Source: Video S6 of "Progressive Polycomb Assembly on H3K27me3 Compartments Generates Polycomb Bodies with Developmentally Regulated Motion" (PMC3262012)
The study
The authors image Polycomb group proteins, which keep developmental genes silent, in nuclei of living Drosophila embryos. They ask how the nuclear spots these proteins form, called PC bodies, are distributed and move during embryogenesis, and compare them with chromatin.

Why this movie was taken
It follows PC bodies over longer times than the paper's 15 s and 3 min recordings. Embryos express Polycomb fused to GFP (PC-GFP, shown in grey; brighter means more PC-GFP). The cells are described as epidermal cells in the anterior part of the embryo. The file joins title cards and several sequences, of 30 and 10 min, from embryos at stages 5 (blastoderm cellularization), 11 (germ band elongation) and 15; which duration belongs to which stage is not stated. Confocal volumes were taken about every 10 s (12 sections, 0.5 µm apart). A clock is printed at lower left, and reads about 10 min 10 s in the last frame. Scale bar 2 µm in the last frame.

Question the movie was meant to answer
How do the PC-GFP spots behave within each nucleus, and relative to one another, over minutes, at each of the stages?

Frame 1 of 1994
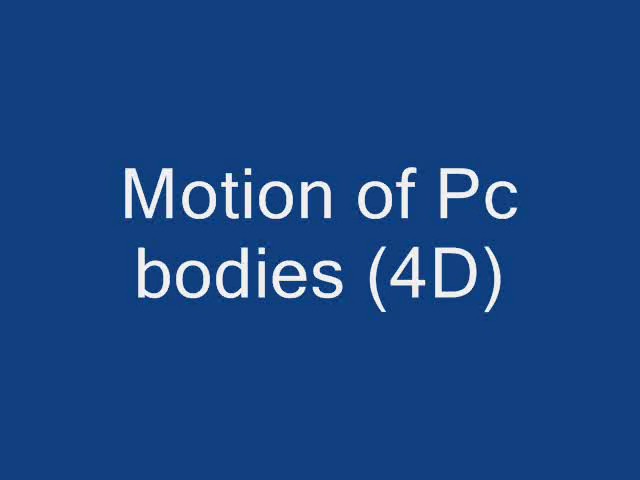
Polycomb is the chromatin-reading subunit of PRC1, one of the complexes that keep developmental genes, including the Hox genes, silent in cells where they should stay off. From other work, PRC2 methylates histone H3 on lysine 27, Polycomb binds that mark through its chromodomain, and PRC1 helps compact the chromatin and hold it repressed. Many target loci lie in or near local concentrations of these proteins, the PC bodies, and distant targets sometimes share one. Polycomb molecules exchange between bound and free pools within seconds to minutes, so a spot can persist while its molecules turn over.

PC-GFP therefore reports both the bodies and the diffuse nucleoplasmic pool. If bodies are anchored to their target chromatin, they should jiggle within small territories, limited by the polymer and its neighbours; freely diffusing bodies would wander across the nucleus and meet often. Comparing stages 5, 11 and 15 asks whether this mobility changes as rapidly developing blastoderm nuclei give way to differentiating epidermis. Whole-nucleus drift and rotation will have to be separated from movement of bodies relative to one another.

No embryo is in view yet: this frame is a title card announcing PC body motion in 4D (three dimensions over time), so it says nothing about the nuclei's state.

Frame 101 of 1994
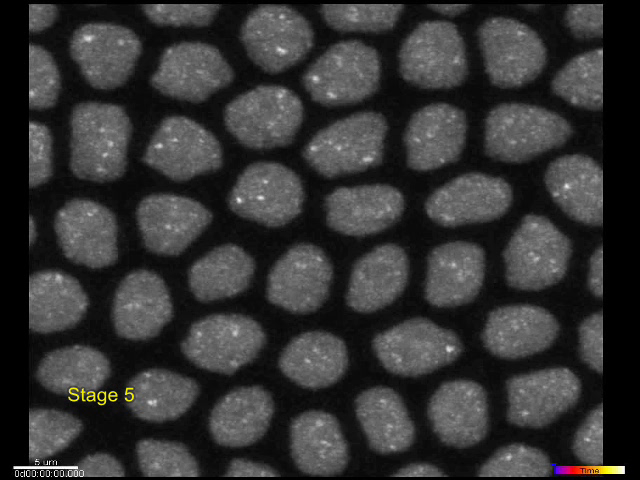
At stage 5 these blastoderm nuclei hold most of their Polycomb as a dispersed nucleoplasmic pool, with only a small share concentrated in bodies. PC-GFP fills each nucleus, about 5-6 µm across, while the cytoplasm between nuclei is nearly empty, so the protein is efficiently imported and kept inside. All the nuclei are intact and none shows mitotic figures, as expected for the long interphase of cycle 14, when membranes grow down between them (unlabelled here).

Against this haze, many nuclei carry a few distinct spots among fainter specks, and others almost none. In other work, H3K27 methylation domains build up strongly around this stage, so Polycomb is probably just gathering on its targets, with the brightest spots marking larger or clustered loci. Differences between neighbours could also reflect bodies lying outside the roughly 6 µm imaged depth. The clock stands at zero, so this is the starting arrangement; mobility cannot be judged yet.

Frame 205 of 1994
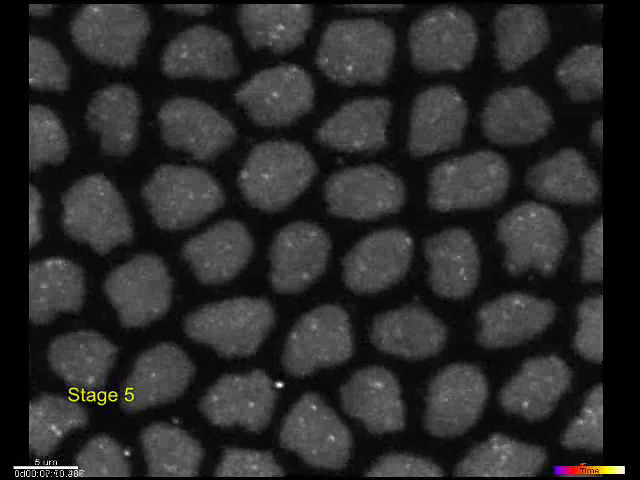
Polycomb remains mostly dispersed in these interphase nuclei, and its few bodies are carried along as the nuclei shift and change shape. Over roughly 8 minutes the row pattern persists, but initially smooth nuclei become angular or notched. In other work, cytoskeletal forces, notably from microtubules, deform the envelope at this stage and stir the chromatin; that probably contributes to the spot motion here.

One nucleus shows a close pair of spots near the same side at the start, midway and at the end, with weaker signal between. If these are the same bodies, they hold a limited territory, consistent with chromatin anchoring. A neighbour's bright spot stays near one edge for the first minutes, then cannot be followed, so it may have dissolved or left the imaged depth. Overall dimming is probably largely bleaching, so fainter spots need not mean Polycomb left its targets. Bright particles appearing between nuclei are probably cytoplasmic granules rather than PC bodies.

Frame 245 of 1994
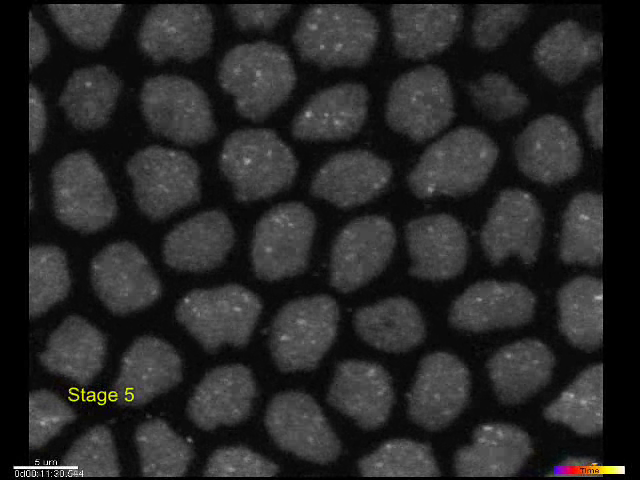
The PC bodies are still mostly keeping to parts of their nuclei while the envelopes around them are reshaped, which fits spots tethered to chromatin rather than free to roam. One nucleus keeps a small spot cluster in the same half for about 2 minutes, after which its spots spread out and fade; an elongated neighbour has spots near one long edge in nearly every view. Spot spacing changes within these regions, but identities are uncertain at this sampling, so I cannot claim fusions or splits.

One nucleus holds a deep notch on the same side throughout, too stable for random flicker; a microtubule bundle or the centrosome probably presses there. Another develops a small zone lacking PC-GFP, perhaps a nucleolus or an envelope infolding. A nucleus that shrinks and dims is probably moving out of the imaged depth, since its neighbours stay bright. The diffuse Polycomb pool otherwise remains dominant, with no clear further dimming.

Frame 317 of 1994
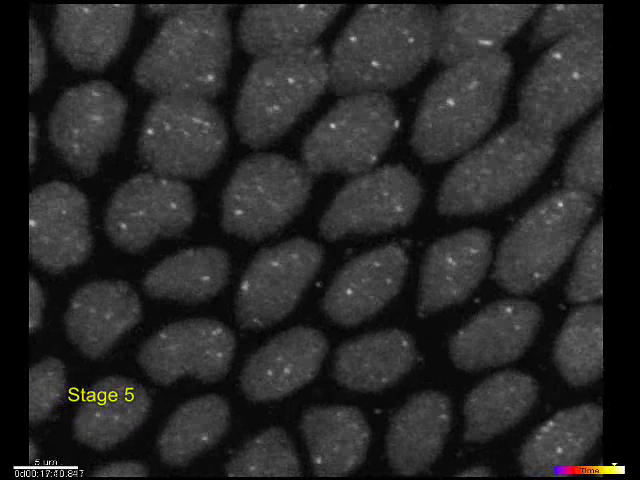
The epithelium is shifting as a sheet, and the PC bodies are carried with their nuclei while mostly keeping their own regions. Over about 6 minutes nuclei slide together, lengthen along a shared oblique axis and begin to overlap in projection on one side of the field. This is probably tilting and crowding as gastrulation movements begin, perhaps near the cephalic furrow, though nuclear growth may contribute. The shrunken, dim nucleus noted earlier has returned large and spotted, supporting movement in depth.

One notched nucleus keeps two or three bodies in the same lobe for several minutes while their spacing changes, as expected if they are tethered to chromatin that flexes locally. In many nuclei a few bodies now stand out above a fainter haze, so Polycomb may be concentrating on its targets, although a changed imaging depth could also expose them. The zone lacking PC-GFP has disappeared, which favours a transient infolding or a depth effect over a nucleolus.

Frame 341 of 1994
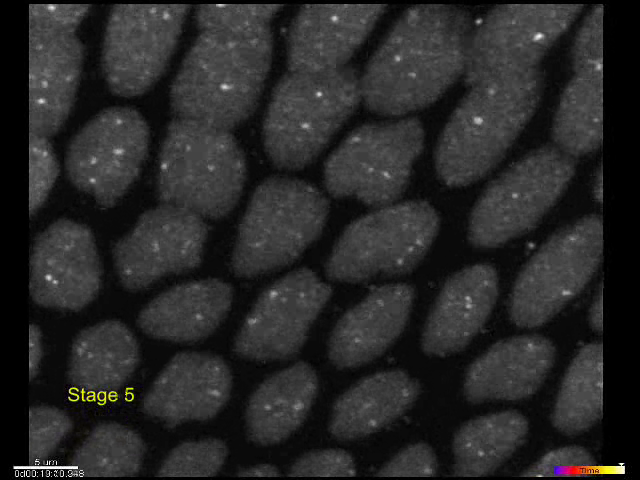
The bodies keep their places within nuclei even as the epithelium carries those nuclei along, which strengthens the case for chromatin tethering. Over about 2 minutes most nuclei travel roughly 2-3 µm, and the more elongated, crowded ones also slide sideways past their neighbours, so the sheet is probably shearing. In one long nucleus the bright body lies at nearly the same offset from the nuclear centre at the start and end, despite that displacement.

Nearby, another nucleus keeps a central group of bodies that repeatedly changes spacing, ending as a short row. Such local rearrangement fits flexing chromatin, though bodies passing over one another in projection would look similar, so I would not call fusions.

The envelopes remain pliable: one deep notch flattens while a different nucleus becomes indented, so these pushes last minutes rather than being permanent. A very bright particle hugging one nucleus's margin lies at or outside the envelope for part of the interval, so it is probably cytoplasmic, not a PC body.

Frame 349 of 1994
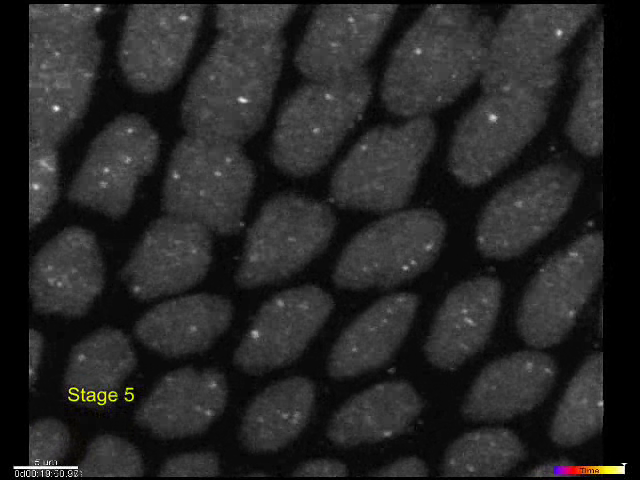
The bodies behave as points on a shared, flexing chromatin scaffold, holding their arrangement while the nucleus around them is remodelled. In about half a minute one nucleus changes from a notched oval to a longer shape with a blunt end and a dented side. Its four bodies nevertheless keep the same order: the two farthest from the blunt end stay roughly 2.3 µm apart, while another pair closes from about 1.5 to 1.1 µm. Three bodies in the next nucleus also keep nearly the same triangle. Free diffusion would probably have scrambled these patterns, so slow, confined motion within chromatin is the better reading.

The sheet keeps shearing: the crowded nuclei drift about 1 µm, with a sideways component that is absent or slightly reversed in the rounder rows beyond.

Not every body can be followed. One formerly notched nucleus smooths out and loses its bright central group, either because Polycomb dispersed or, more likely, because the bodies left the imaged depth.

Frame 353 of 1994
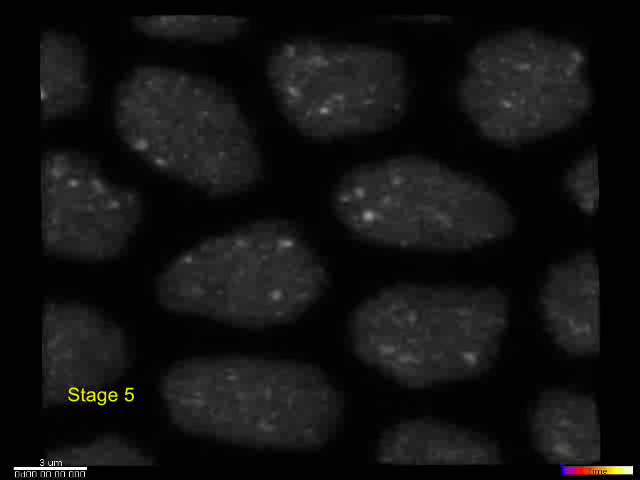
These are different stage 5 nuclei at the start of a new recording, with the clock back at zero, so none of the difference from the last view is a response of the system. The earlier run ended just short of 20 minutes with distinct bodies still present, so dispersed Polycomb and local concentrations coexist throughout it.

The same organization recurs here: PC-GFP fills interphase nuclei about 7 µm long, with bodies over the haze. Their arrangement is nucleus-specific. One nucleus gathers several bodies within about 2 µm at one end, its neighbour spreads four across some 4 µm, and another has a pair about 1.1 µm apart at its margin. Since homologous chromosomes are only partly paired at this stage in other work, and target loci cluster variably, such differences are plausible, though projection and depth contribute. Many nuclei also carry fainter patches, perhaps smaller or loosely grouped targets. These well-separated bodies give good reference points for relative motion, which cannot be judged yet.

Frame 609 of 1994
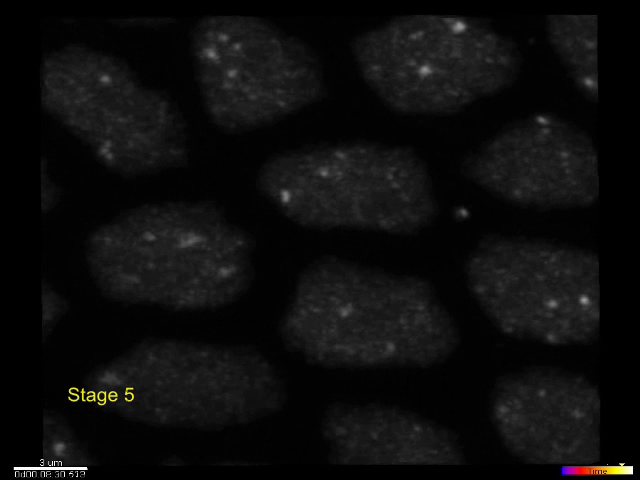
The bodies stay confined to regions of their nuclei but rearrange within them, so at stage 5 their chromatin tether looks loose over minutes. In the central nucleus, the cluster at one end moves inward and becomes indistinct around 4 min, but three or four bodies are distinct again in that same half from about 5 to 6.5 min, and two still stand out there at 8.5 min. The half is therefore remembered while number and spacing change. In the nucleus beside it, one side nearly always holds a body, though its companions keep changing. A near-fixed arrangement thus lasts half a minute, not several. Polycomb exchange, or bodies leaving the imaged depth, could explain the appearances and losses as well as movement, so I would not call fusions.

The sheet carries all nuclei about 3 µm together without neighbour exchange, unlike the shearing before. Smooth envelopes become angular and briefly notched, probably from cytoskeletal forces that also stir the chromatin. A particle between nuclei brightens and drifts with the tissue, so it is probably a cytoplasmic granule.

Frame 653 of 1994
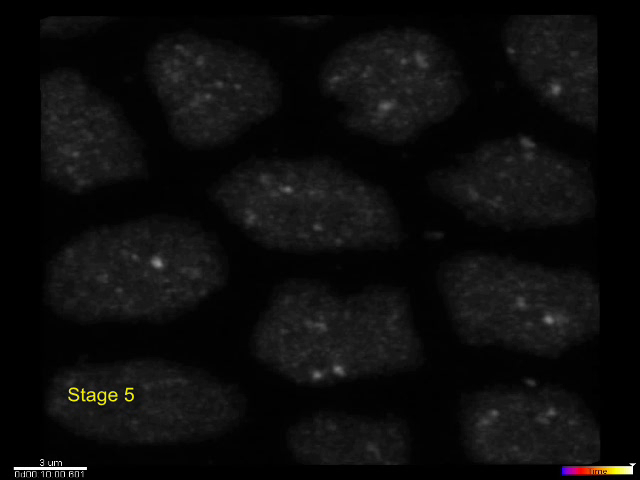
Where bodies can be followed, chromatin restricts their separation while letting them flex by a few tenths of a micrometre within seconds. Over 90 s one nucleus keeps two bright bodies 2.3-2.9 µm apart as its edge becomes notched. A pair in a neighbour stays about 1.3-1.7 µm apart while its axis tilts, so part of this motion is probably the nucleus turning or deforming.

Another nucleus keeps one body in the same half; it alternates between elongated and compact, perhaps two loci moving in and out of alignment, so I would not call fusion. A second body there reaches the nuclear margin, then becomes hard to find. In the central nucleus a marginal spot fades and returns within tens of seconds, which suits movement in depth better than disassembly and reassembly.

The sheet drifts about 1.5-1.8 µm. One envelope indents deeply, while two bodies brighten and seem to draw together near the opposite margin; one inward push might cause both, but that is a guess.

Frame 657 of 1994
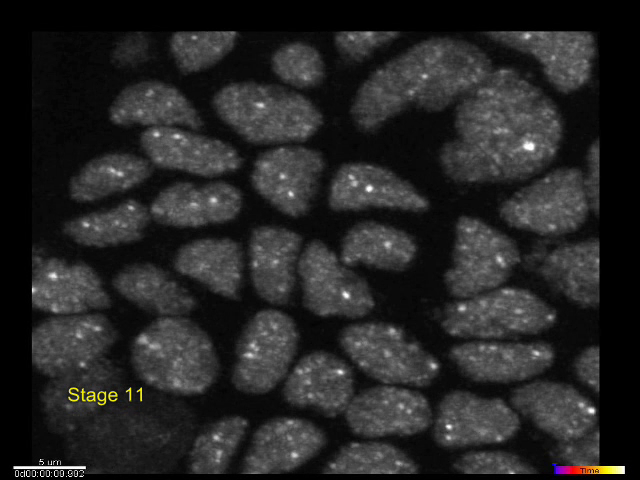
These are different nuclei in a stage 11 embryo, with the clock back near zero, so the contrast with stage 5 compares two developmental states rather than showing a response. The second stage 5 recording stopped at about 10 min with distinct bodies still present.

Polycomb is now gathered into several compact bodies in most nuclei, though a nucleoplasmic pool remains. One elongated nucleus carries a row of bodies near one edge, and another has a touching pair. This fits Polycomb having built up on its silenced targets as cells take on identities, but different display and bleaching prevent comparing intensities with stage 5.

Nuclei also vary more in size and packing: many are about 6-7 µm long, while one curved nucleus reaches about 10 µm, so cell types or cycle phases probably differ. A dim, roughly 10 µm area without a nuclear outline may be a mitotic cell with Polycomb released throughout it, or an out-of-focus cell. Mobility cannot be judged yet.

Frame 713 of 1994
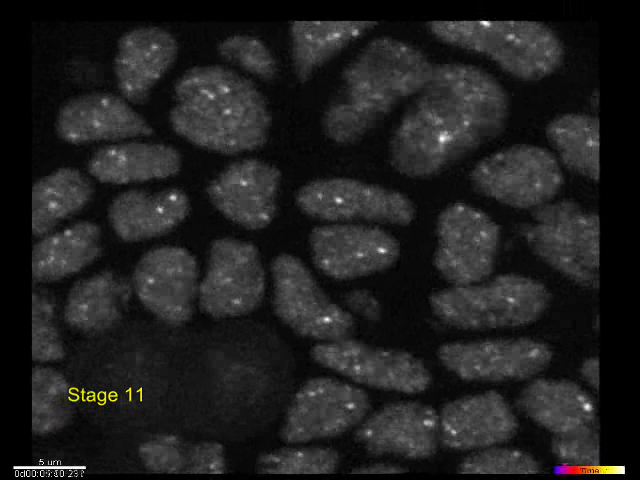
Two cells are now entering mitosis, and their Polycomb leaves its compact interphase organization. A large round nucleus becomes patchy in the first minute, probably as its chromosomes condense, then gives way within about another minute to a dim, cell-wide haze. Its neighbour does the same after about 3 min. This spread probably follows breakdown of the nuclear barrier, with most PC-GFP released from chromatin. In other work, Polycomb largely leaves mitotic chromosomes, though a small fraction stays bound. The sequence also makes mitosis the better reading of the dim area seen at the start.

Neighbouring interphase nuclei keep their bodies, so this is not bleaching. One holds a cluster at the same end for about 5 min while its spacing changes. The nucleus below repeatedly shows two bodies, about 1.5 µm apart at first and 1.2 µm at the end, as its envelope becomes notched. Both fit loose chromatin tethering. Another nucleus has rounded and shows more bodies; it may be approaching division, but that is a guess.

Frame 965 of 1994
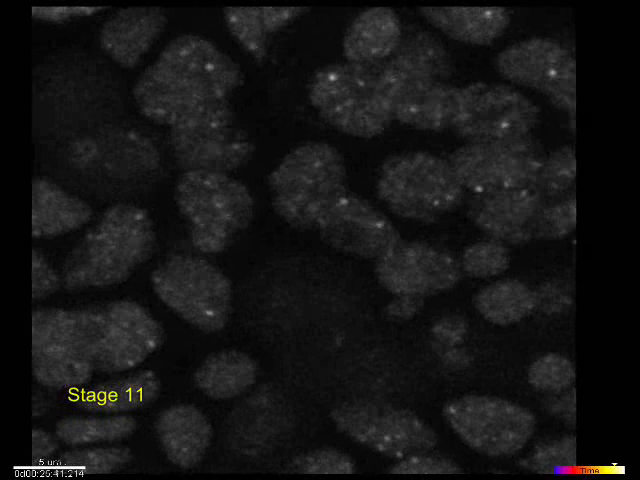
The mitotic cells complete division, and Polycomb returns to their daughter nuclei about 4 min after it dispersed. In the first of the two hazy cells a pair of weak signals appears by about 6 min, and in its neighbour by about 7.7 min. Four small nuclei are recognizable by about 8.5 min, and by 11-12 min they are round and about 3.5 µm across. This confirms that the dispersal was mitotic. PC-GFP is probably re-imported as envelopes reform: by about 11 min the daughters are slightly brighter than their interphase neighbours, yet their spots stand out only half as much above the haze, and still do at about 14-15 min. Bodies therefore seem to rebuild more slowly than the nuclear pool.

More cells follow asynchronously: one above disperses its Polycomb by about 12 min, and others do so later. Near one dim mitotic cell, an interphase nucleus bends into a crescent around it, probably squeezed by mitotic rounding.

A large undivided nucleus keeps several bodies while their arrangement changes, so confinement is loose over minutes. Individual bodies cannot be traced this long. The rounded nucleus I suspected of preparing to divide apparently remains in interphase. General dimming, probably bleaching, and overlap make the apparent loss of bodies unreliable.

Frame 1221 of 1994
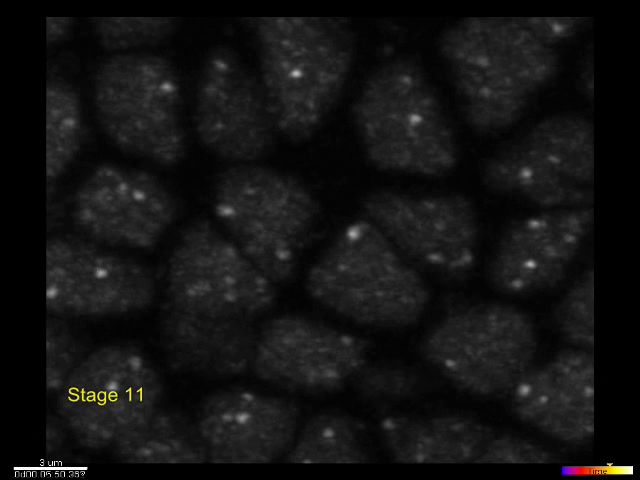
The clock has reset, so this is a second stage 11 recording of different nuclei, and the contrast with the last view is not a response. The earlier run continued to about 30 min with cells still hazy from mitosis and small nuclei persisting. Here no nucleus disperses its Polycomb: all appear to be in interphase, about 3.5-5 µm across, perhaps because they have recently divided.

Over almost 7 minutes these nuclei keep most neighbours and become more angular, while many bodies stay in their own regions. One bright body holds the same margin throughout, even as its nucleus becomes pointed there, as chromatin or envelope anchoring would predict. In another nucleus, a pair about 0.7-1.2 µm apart for several minutes closes to about 0.4 µm, then appears as one body for most of the last minute. The two loci may have met, but overlap in projection or loss of one from the imaged depth would look the same. A nearby nucleus loses its brightest body yet keeps spots along its lower edge. General dimming is probably bleaching.

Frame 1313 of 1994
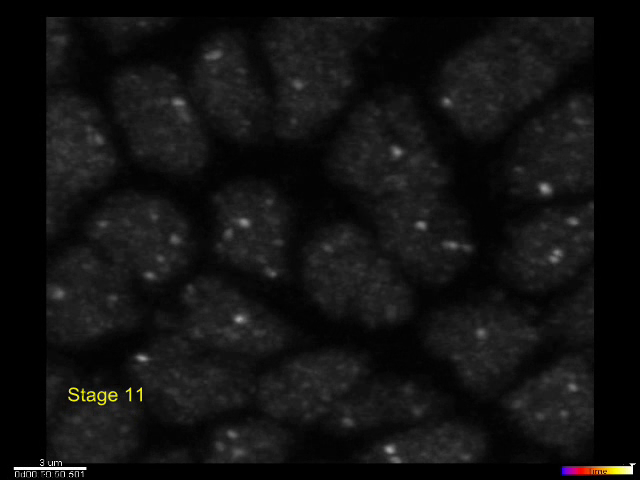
Several stage 11 bodies keep to the same part of their nuclei until this recording ends at about 10 min, even as tissue crowding reshapes the nuclei, so chromatin still seems to limit their range. One nucleus lengthens and tilts with its body always near the same side, and another keeps its brightest body near the same margin. A formerly dim nucleus below its neighbour becomes clearly outlined, probably by rising into the imaged depth, with a body at one end for the last few minutes.

Local arrangements are less stable. The bright marginal body noted earlier dims, appears as two adjacent spots, then as a streak, and is only faint once its pointed nucleus has rounded. That weakens my case for fixed anchoring there: two loci may have separated, Polycomb may have partly dispersed, or the nucleus may have turned. Another nucleus's body fades and a bright one reappears nearby, as movement in depth could produce. No nucleus visibly enters mitosis.

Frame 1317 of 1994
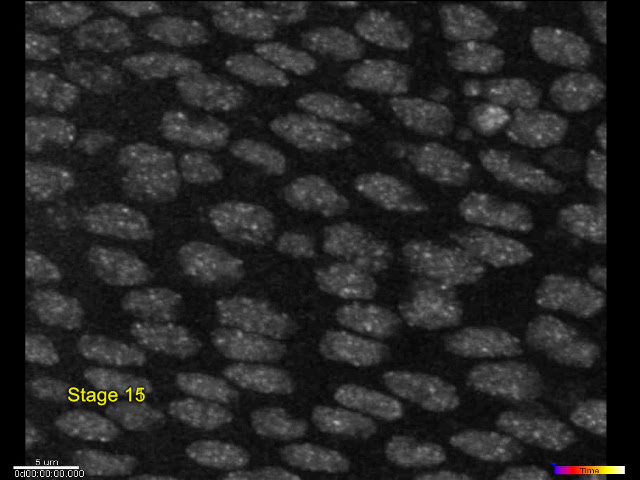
These are different nuclei in a stage 15 embryo, with the clock back at zero, so the contrast with stage 11 compares developmental states rather than showing a response. Polycomb now forms many small bodies in almost every nucleus, over a persistent nucleoplasmic pool. This would fit a broader set of target loci holding Polycomb as epidermal cells differentiate, but the wider field and different display prevent comparing body number or intensity reliably.

Most nuclei are ovals about 4.5-5.5 µm long and 2.5 µm wide, sharing an oblique long axis, so the cells are probably stretched or aligned by tissue tension. No cell shows the mitotic haze seen at stage 11; in other work most epidermal cells have stopped dividing by now.

One compact nucleus, under 3 µm across, is much brighter than its neighbours and has small PC-GFP-containing particles beside it. It is probably a condensed, fragmenting apoptotic nucleus. Mobility cannot be judged yet.

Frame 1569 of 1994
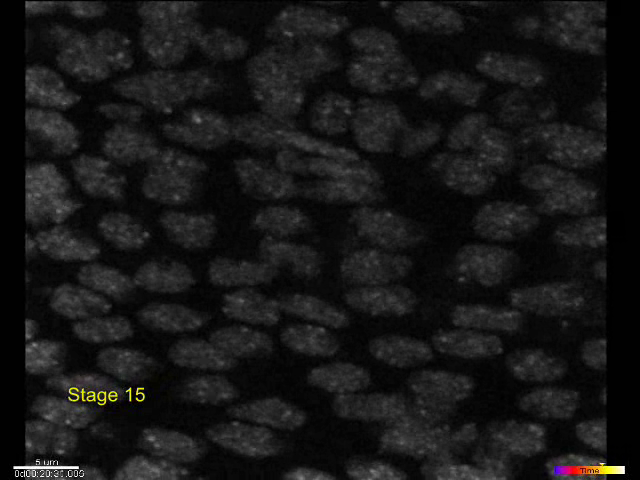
The stage 15 epidermis is moving as a cohesive sheet and carrying its Polycomb with it. Over about 20 min nuclei travel roughly 12 µm at a fairly steady 0.6 µm/min, so whole-nucleus displacement probably far exceeds the movement of bodies within nuclei. A stack of three nuclei keeps its order for most of the interval, so neighbours stay together.

Further along the direction of travel, nuclei crowd and overlap from about 10 min, and by 16-20 min some appear as thin parallel bands. The epidermis is probably folding there, so that nuclei are seen edge-on; head involution could drive this, but that is a guess.

Many small bodies persist, but individual ones cannot be followed at this sampling, and the overall dimming is probably bleaching. The bright, possibly apoptotic nucleus travels with its neighbours, fades by about 10 min near the field's edge and is then lost, so its fate is unknown. No mitotic dispersal is evident.

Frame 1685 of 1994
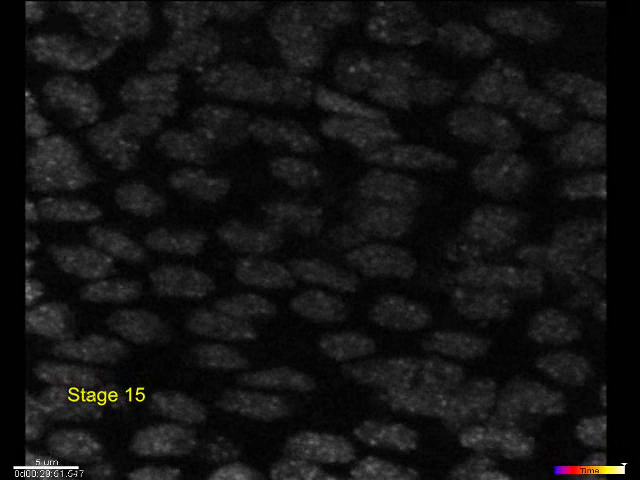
The stage 15 epidermis is slowing and changing course, and its nuclei still ride with it as a coherent sheet. Nuclei travel about 3 µm in just over 9 minutes, roughly half the earlier average: more than 1 µm in the first 1.5 minutes, then a fairly steady creep of about 0.2 µm/min that has not stopped by the end. Motion roughly along the nuclei's long axes, which dominated before, has almost ceased after the first minutes, while motion across those axes continues. Side-by-side and overlapping pairs stay together, so the cells are not exchanging neighbours. One pull on the sheet has probably eased while another persists, though this could be a pause.

The thin, edge-on nuclei persist and splay apart, the lowest sliding sideways as a long spindle. Nuclei behind them and farther along the sheet become more overlapped, so crowding or tilting is spreading.

Within nuclei, Polycomb remains a haze with many small bodies. One nucleus shows a spot near the same end in several views, which would fit chromatin anchoring, but its identity is uncertain. Continued dimming, probably bleaching, hides most bodies, so their loss cannot be judged. No mitotic dispersal is visible.

